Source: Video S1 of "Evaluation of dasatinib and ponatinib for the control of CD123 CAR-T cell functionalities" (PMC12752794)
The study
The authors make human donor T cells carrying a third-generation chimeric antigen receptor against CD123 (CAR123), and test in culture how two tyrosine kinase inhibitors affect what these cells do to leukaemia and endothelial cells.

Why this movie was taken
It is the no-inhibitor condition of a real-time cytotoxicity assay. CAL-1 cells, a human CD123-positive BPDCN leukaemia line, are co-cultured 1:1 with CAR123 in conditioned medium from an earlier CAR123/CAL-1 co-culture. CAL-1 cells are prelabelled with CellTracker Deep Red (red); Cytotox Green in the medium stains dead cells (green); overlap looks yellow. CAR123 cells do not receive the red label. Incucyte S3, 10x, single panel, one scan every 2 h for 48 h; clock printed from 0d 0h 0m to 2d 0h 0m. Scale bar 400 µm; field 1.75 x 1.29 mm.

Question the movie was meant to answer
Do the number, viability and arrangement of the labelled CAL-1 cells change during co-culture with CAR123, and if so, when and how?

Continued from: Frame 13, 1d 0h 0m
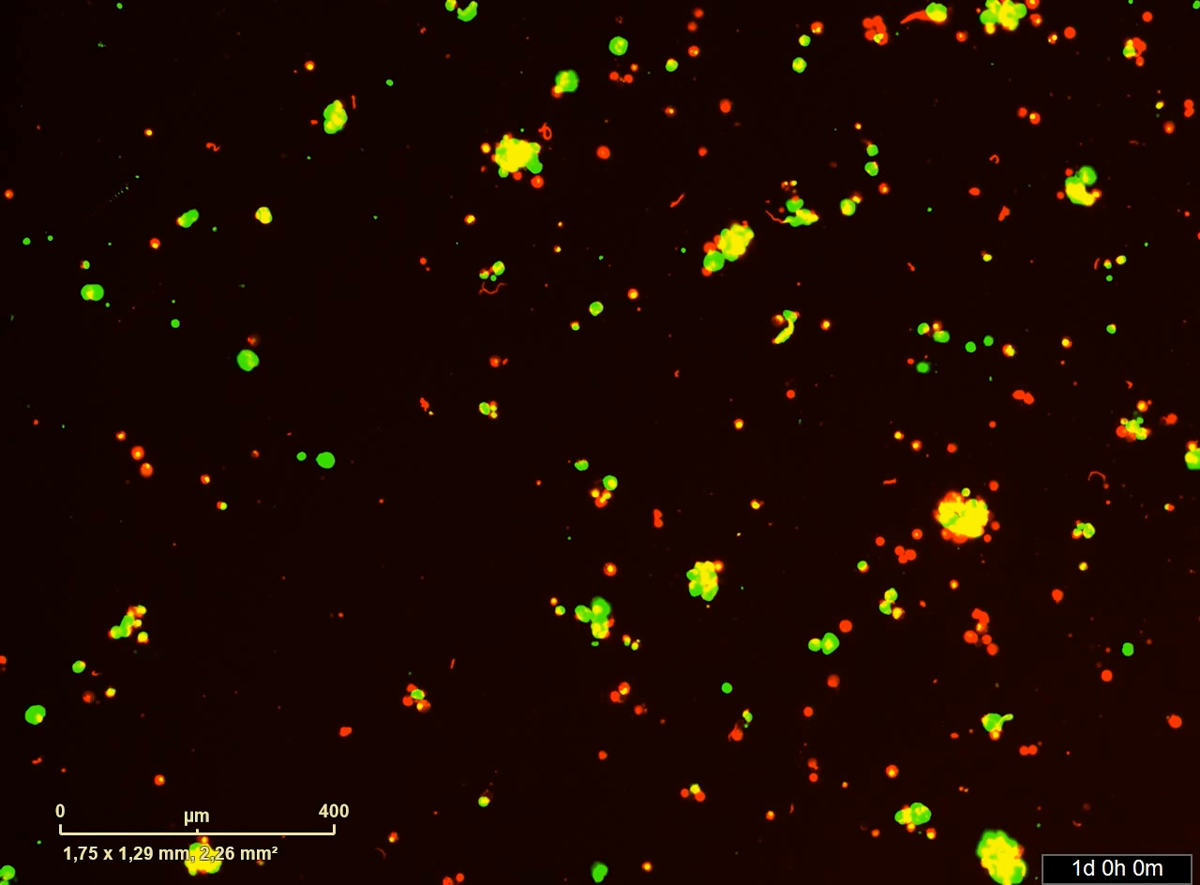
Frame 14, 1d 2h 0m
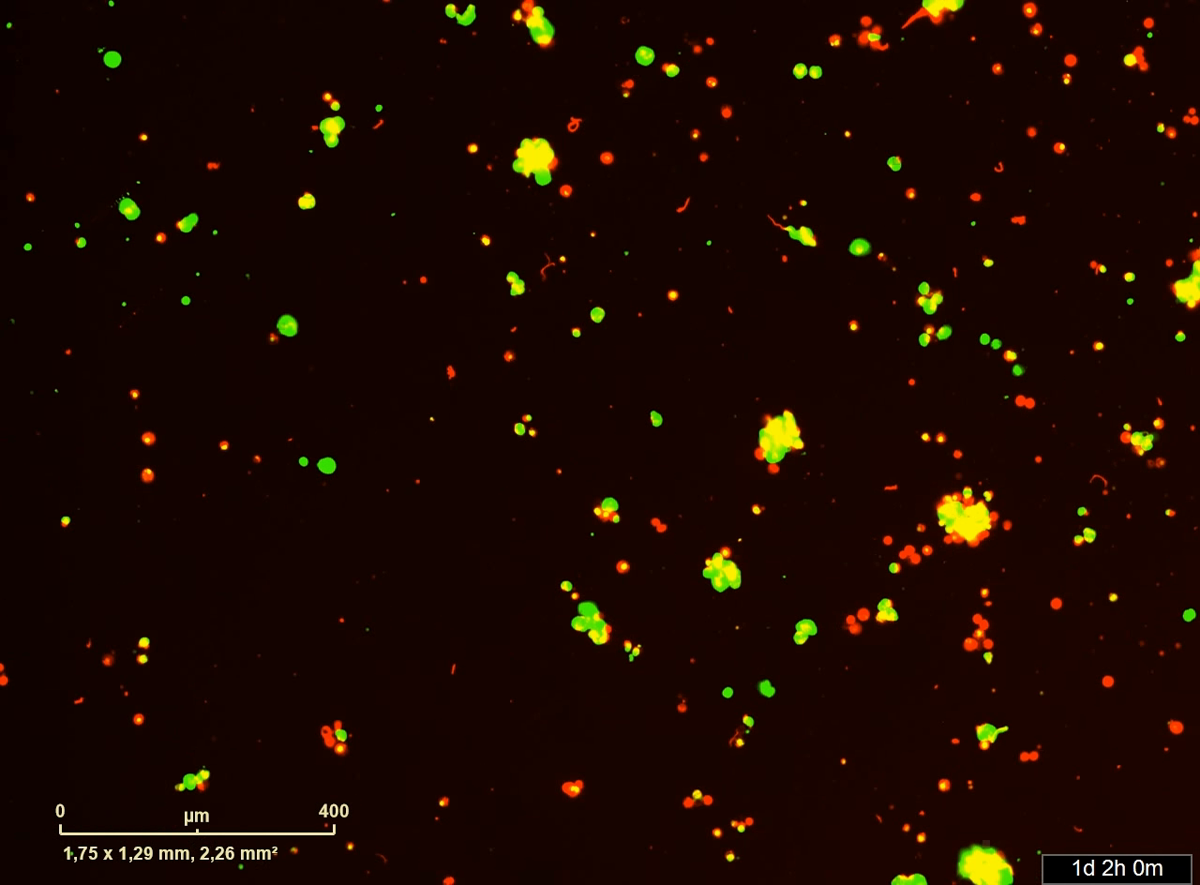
CAL-1 aggregates are still moving and picking up neighbours, with little clear new death. A mostly double-positive mass in the middle of the well has left its position, and a larger one now lies about 280 µm away. These are probably the same aggregate, because a curved dead body and an intact single cell lying roughly along its path have both gone, as if swept up. Small cells near the path mostly shift far less, so a uniform current would not explain it.

That averages over 2 µm per minute, within the range known for crawling T cells. Unlabelled CAR123 cells could be hauling the mass, but a loosely attached clump that rolls or drifts in local flow would look similar.

By contrast, the large mass on the denser side has stayed put and looks more ragged at its rim, so steady compaction has not continued there. Its nearby intact cells remain beside it and exclude Cytotox Green, so proximity to a dead-centred aggregate does not ensure rapid killing.

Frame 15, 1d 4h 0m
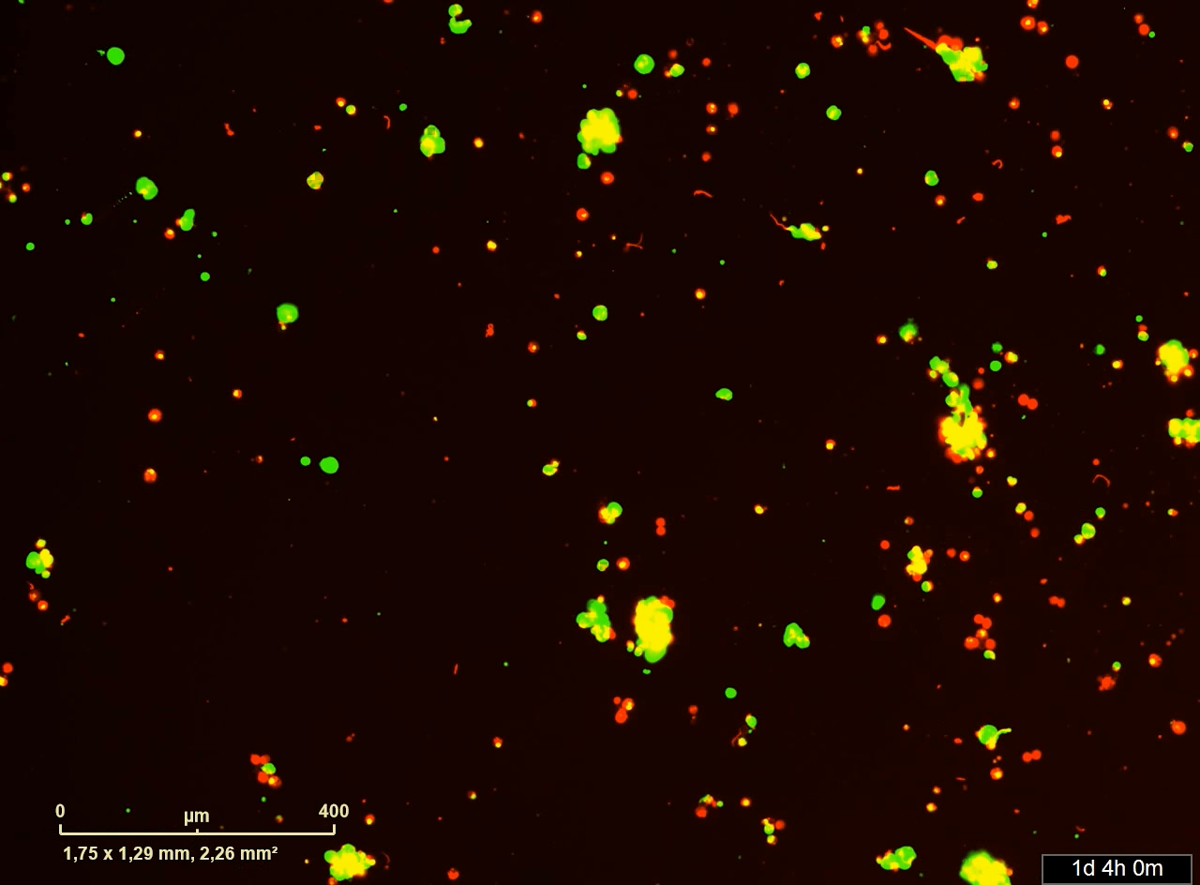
CAL-1 aggregates keep merging. Two dead-centred masses in the middle of the well have gone, and one larger double-positive mass about 95 µm long now sits beside a dead group that hardly moved. If they are its sources, they travelled roughly 330 and 130 µm, carrying a few intact cells on the rim.

The mass on the denser side, stationary last time, has moved about 125 µm and now carries a tail of Cytotox-positive bodies, probably gathered from small dead groups nearby. The tail suggests sticky DNA or membranes tether dead cells, with unlabelled CAR123 cells perhaps pulling. Other large clumps shifted in different directions while many small groups stayed put, so one uniform current is unlikely, but local flow remains possible.

Where intact cells neighboured that mass, a mostly double-positive cluster now sits among several intact cells. New killing could explain it, but so could arrival of the dead cluster just beside them. An intact rosette nearby still excludes Cytotox Green, so killing remains incomplete.

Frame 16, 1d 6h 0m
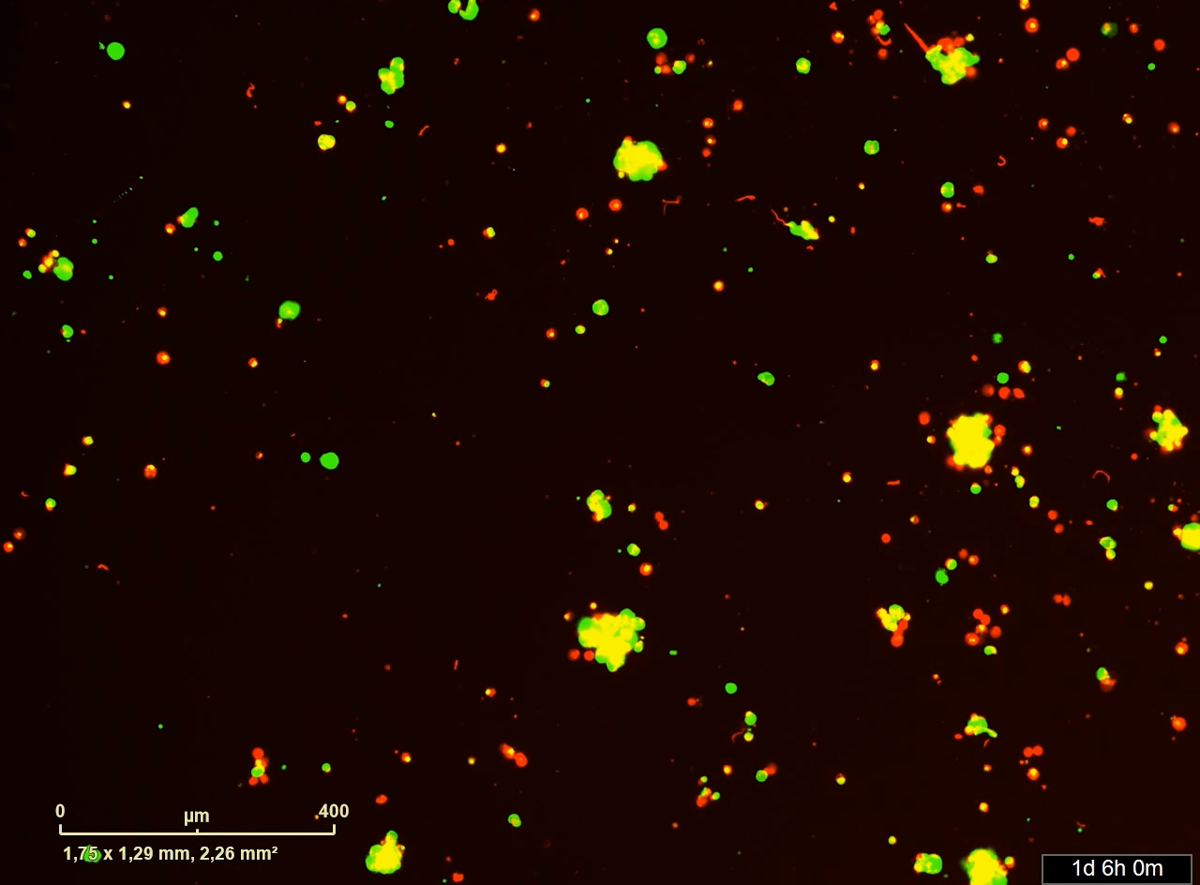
CAL-1 aggregates go on merging and compacting, while newly dead single cells are few. In the middle of the well, the large dead-centred mass and the dead group beside it have become one lobed, mostly double-positive body about 95 µm across. A three-lobed Cytotox-positive clump nearby has gone and may have joined it. The mass on the denser side has hardly moved but has lost its trailing chain and is now compact, about 70 by 85 µm. The chain was probably drawn in, which supports sticky tethers; unlabelled CAR123 cells could supply the pull, though passive folding could look similar.

A smaller dead-centred cluster shifts about 90 µm to where an intact single cell sat and now carries intact cells on its edge, so living targets are probably being collected along with the dead. These cells, the rosette and several around the dense mass still largely exclude Cytotox Green at 30 h, so a subset survives even beside dead-centred aggregates, whether untouched, resistant or dying too early to stain.

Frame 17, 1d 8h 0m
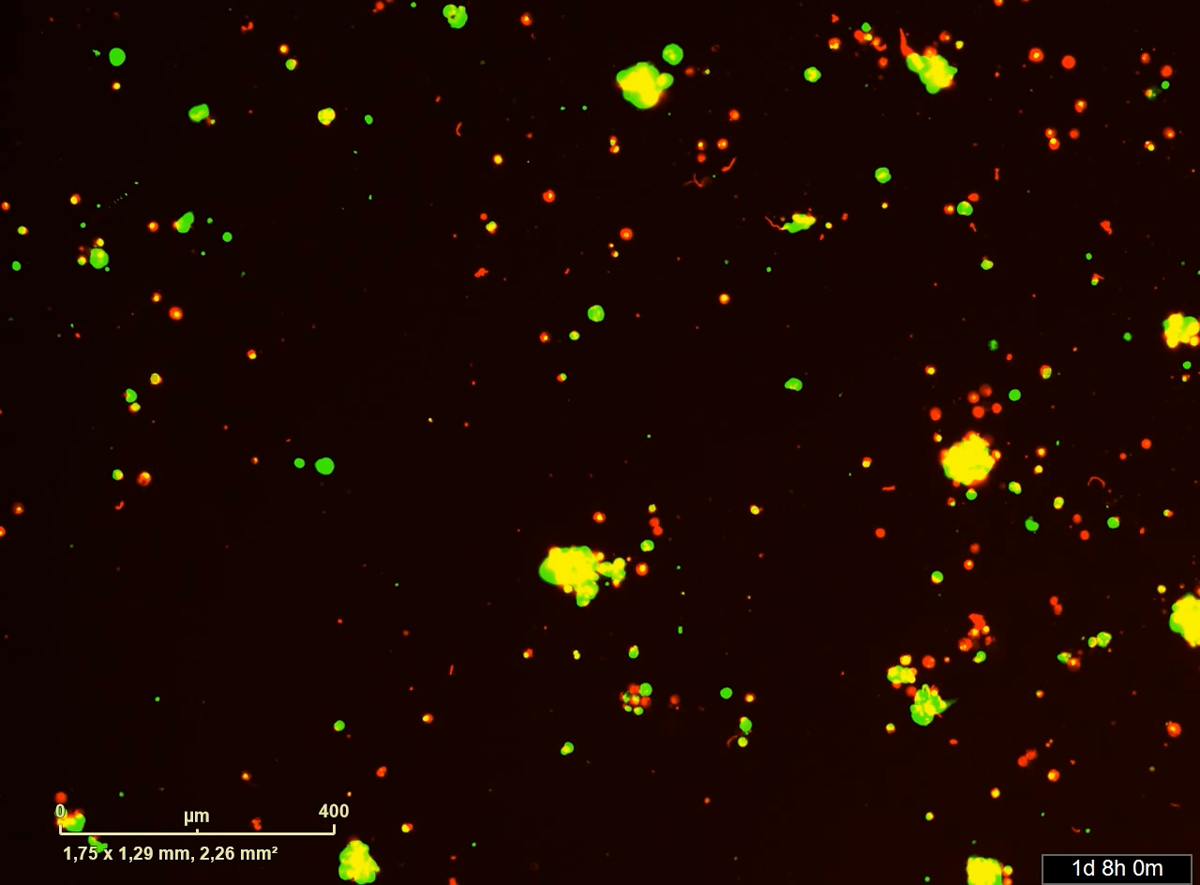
CAL-1 aggregates continue to gather neighbours, while clear new death stays scarce. In the middle of the well, the large dead-centred mass has moved about 120 µm and gained two side lobes. A smaller dead cluster that lay beyond it is gone and probably supplied one of them, whereas the intact pair and single cell beside its path scarcely moved. Two dead-centred groups below the dense mass have also converged to near contact, carrying intact cells along.

A new mixed rosette of intact and dead CAL-1 cells sits where the well was empty, as small groups nearby disappear, so relocation explains it more simply than local killing. Unlabelled CAR123 cells may be moving these bodies, with dead-cell DNA as glue, though local flow and rolling remain possible.

The dense mass shifts little and rounds slightly. Several intact cells beside it, and the older rosette, still largely exclude Cytotox Green at 32 h, so survival beside dead-centred aggregates persists.

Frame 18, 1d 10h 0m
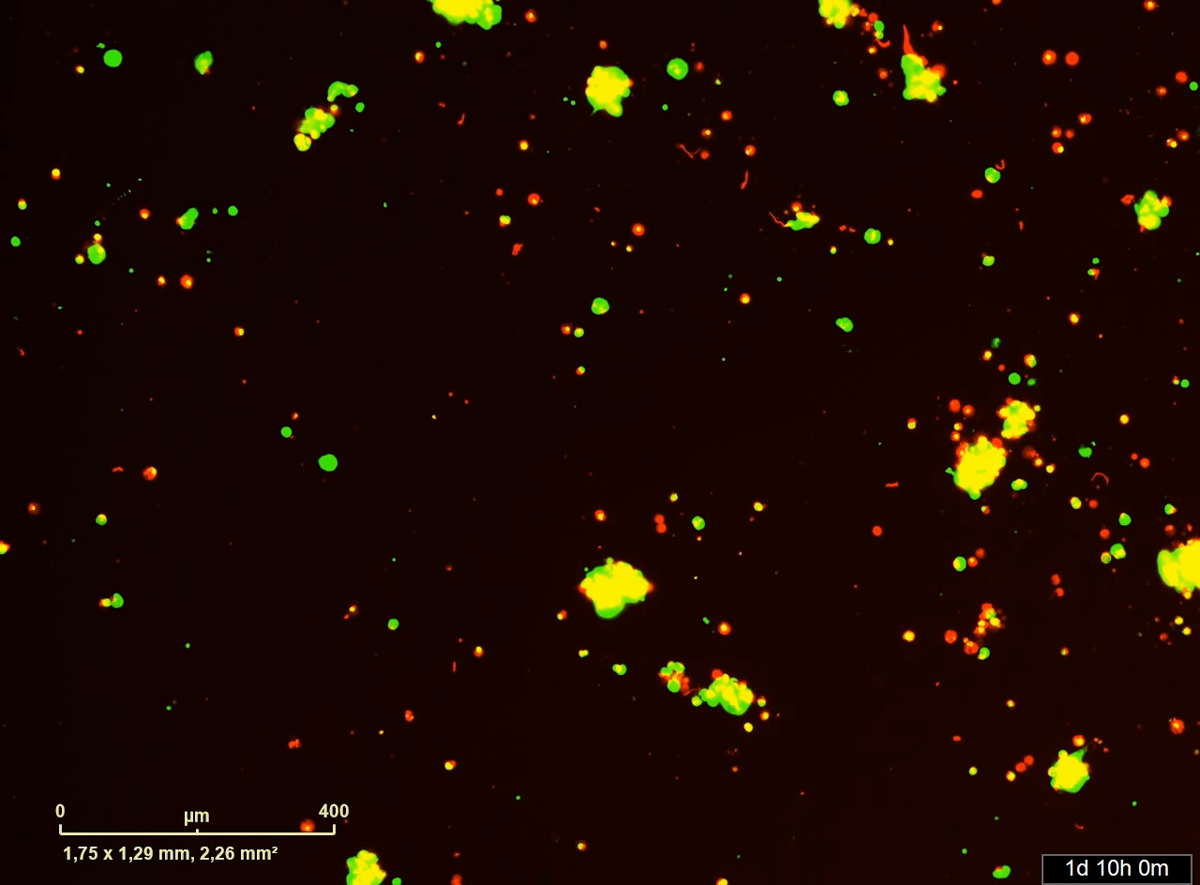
CAL-1 aggregates keep merging and moving, and clear new death is still limited. Below the dense mass, the two converging dead-centred groups have gone. A larger double-positive body now lies about 225 µm away with a pointed projection like one of theirs, so at least that group probably moved there. Intact cells near their old site shifted much less, which again argues against a uniform current.

In the middle of the well, the large mass has drawn in its side lobes and rounded up, while the intact pair beside it stayed put. Unlabelled CAR123 cells may supply the force, though passive folding or rolling remains possible. The newer rosette, still partly intact, has moved and now touches a dead mass that was not there at 32 h.

A double-positive cluster also appears against the dense mass, where intact cells had gathered. It looks too large to come from those cells alone, so arrival probably contributed. One small group below gains a few Cytotox-positive spots, possibly fresh killing; several neighbours still exclude the dye.

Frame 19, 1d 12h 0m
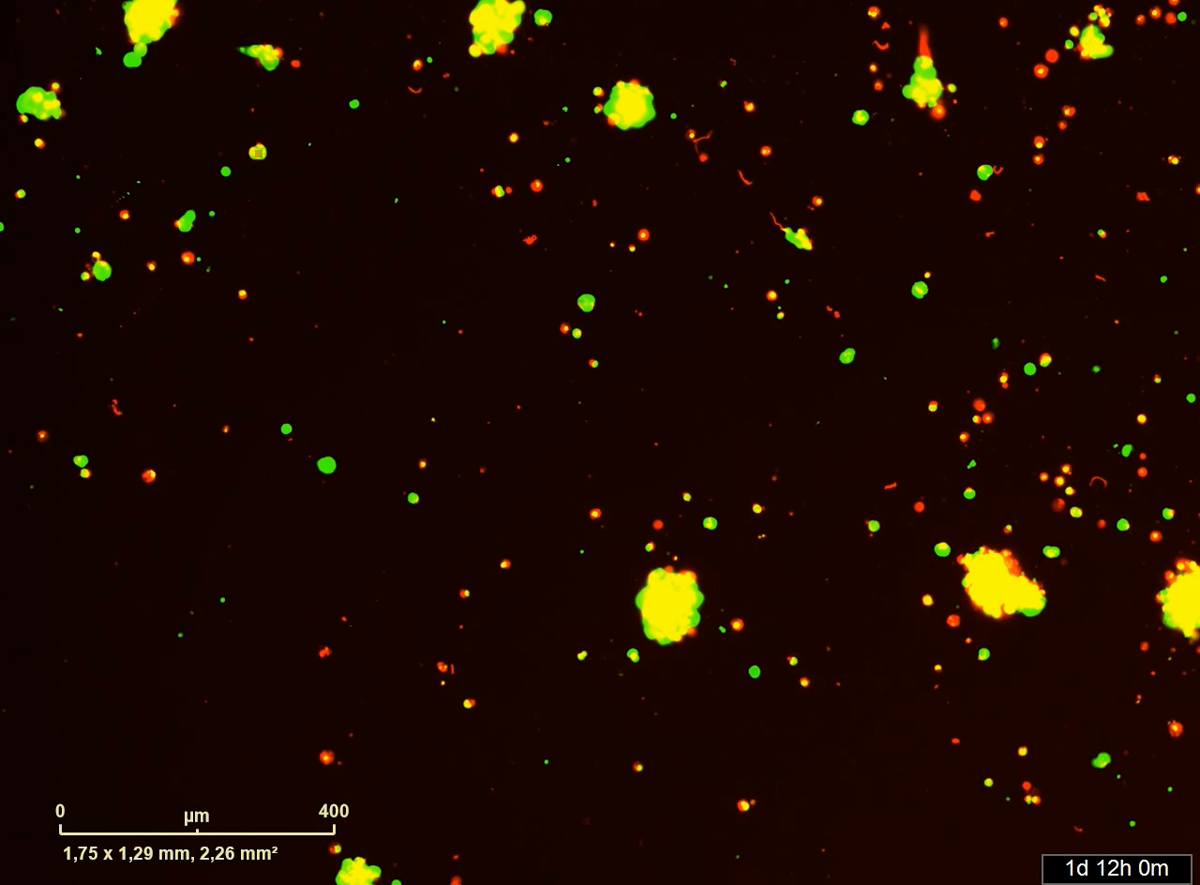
CAL-1 aggregates have gone through a major round of merging, mostly collecting cells that were already dead. In the middle of the well, the large mass, the dead mass below it and the touching rosette have given way to one compact body about 95 by 110 µm, apparently smaller than their combined footprint. They have probably packed together or stacked in depth.

The dense mass has moved about 175 µm, probably fusing with the cluster against it and sweeping up the partly intact group in its path. The pointed body below has also gone and may form its new side lobe. Several intact cells beside its old site stayed behind, so they were only weakly attached, if at all. Unlabelled CAR123 cells could supply the pull, with local flow or rolling still possible.

Collected intact cells may since have died or be hidden by stacking. Few singles can be followed from intact to stained, partly because so few are left: only about 13 round intact ones remain at 36 h, against about 35 at 24 h, so loss has continued through death, collection or both. A large mass has entered at the top edge, so clumps in this field are not a closed population.

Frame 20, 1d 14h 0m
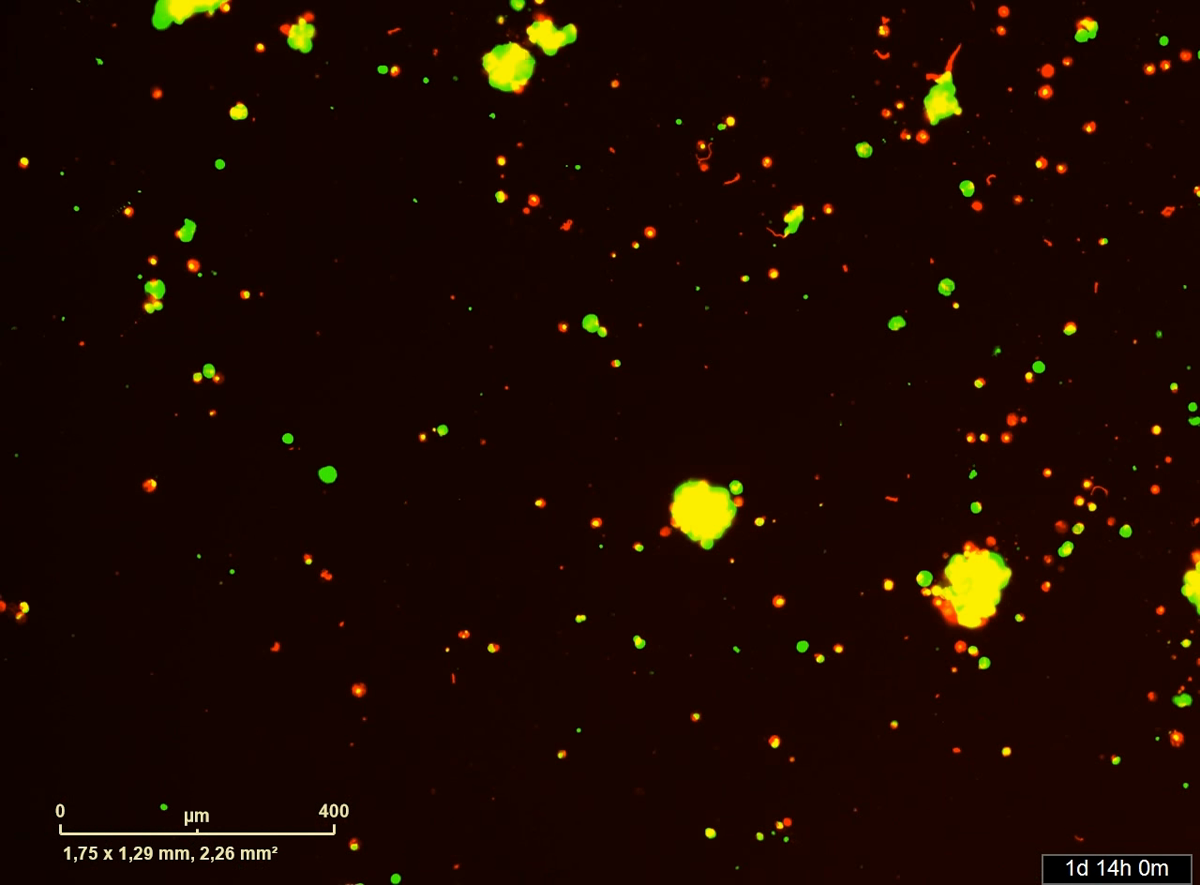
CAL-1 aggregates keep compacting, but this interval makes passive transport more likely than earlier notes suggested. The central dead-centred mass has moved about 150 µm and rounded to roughly 95 µm across. Many singles in the lower middle of the well, both intact and dead, appear to have shifted about 70 to 110 µm in broadly the same direction. Dead cells cannot crawl, so local flow probably contributed, although bodies farther left barely moved and unlabelled CAR123 cells may still add force.

The dense mass has lost its two-lobed outline and packed into a rounder body, with a dye-excluding rim that has grown on one side, probably because a nearby intact cell was collected. Near the top, two large dead-centred masses have converged almost to contact.

Clear new death among singles remains scarce. Intact cells at both masses' rims and in small groups nearby still exclude Cytotox Green at 38 h, so killing remains incomplete even beside dead aggregates.

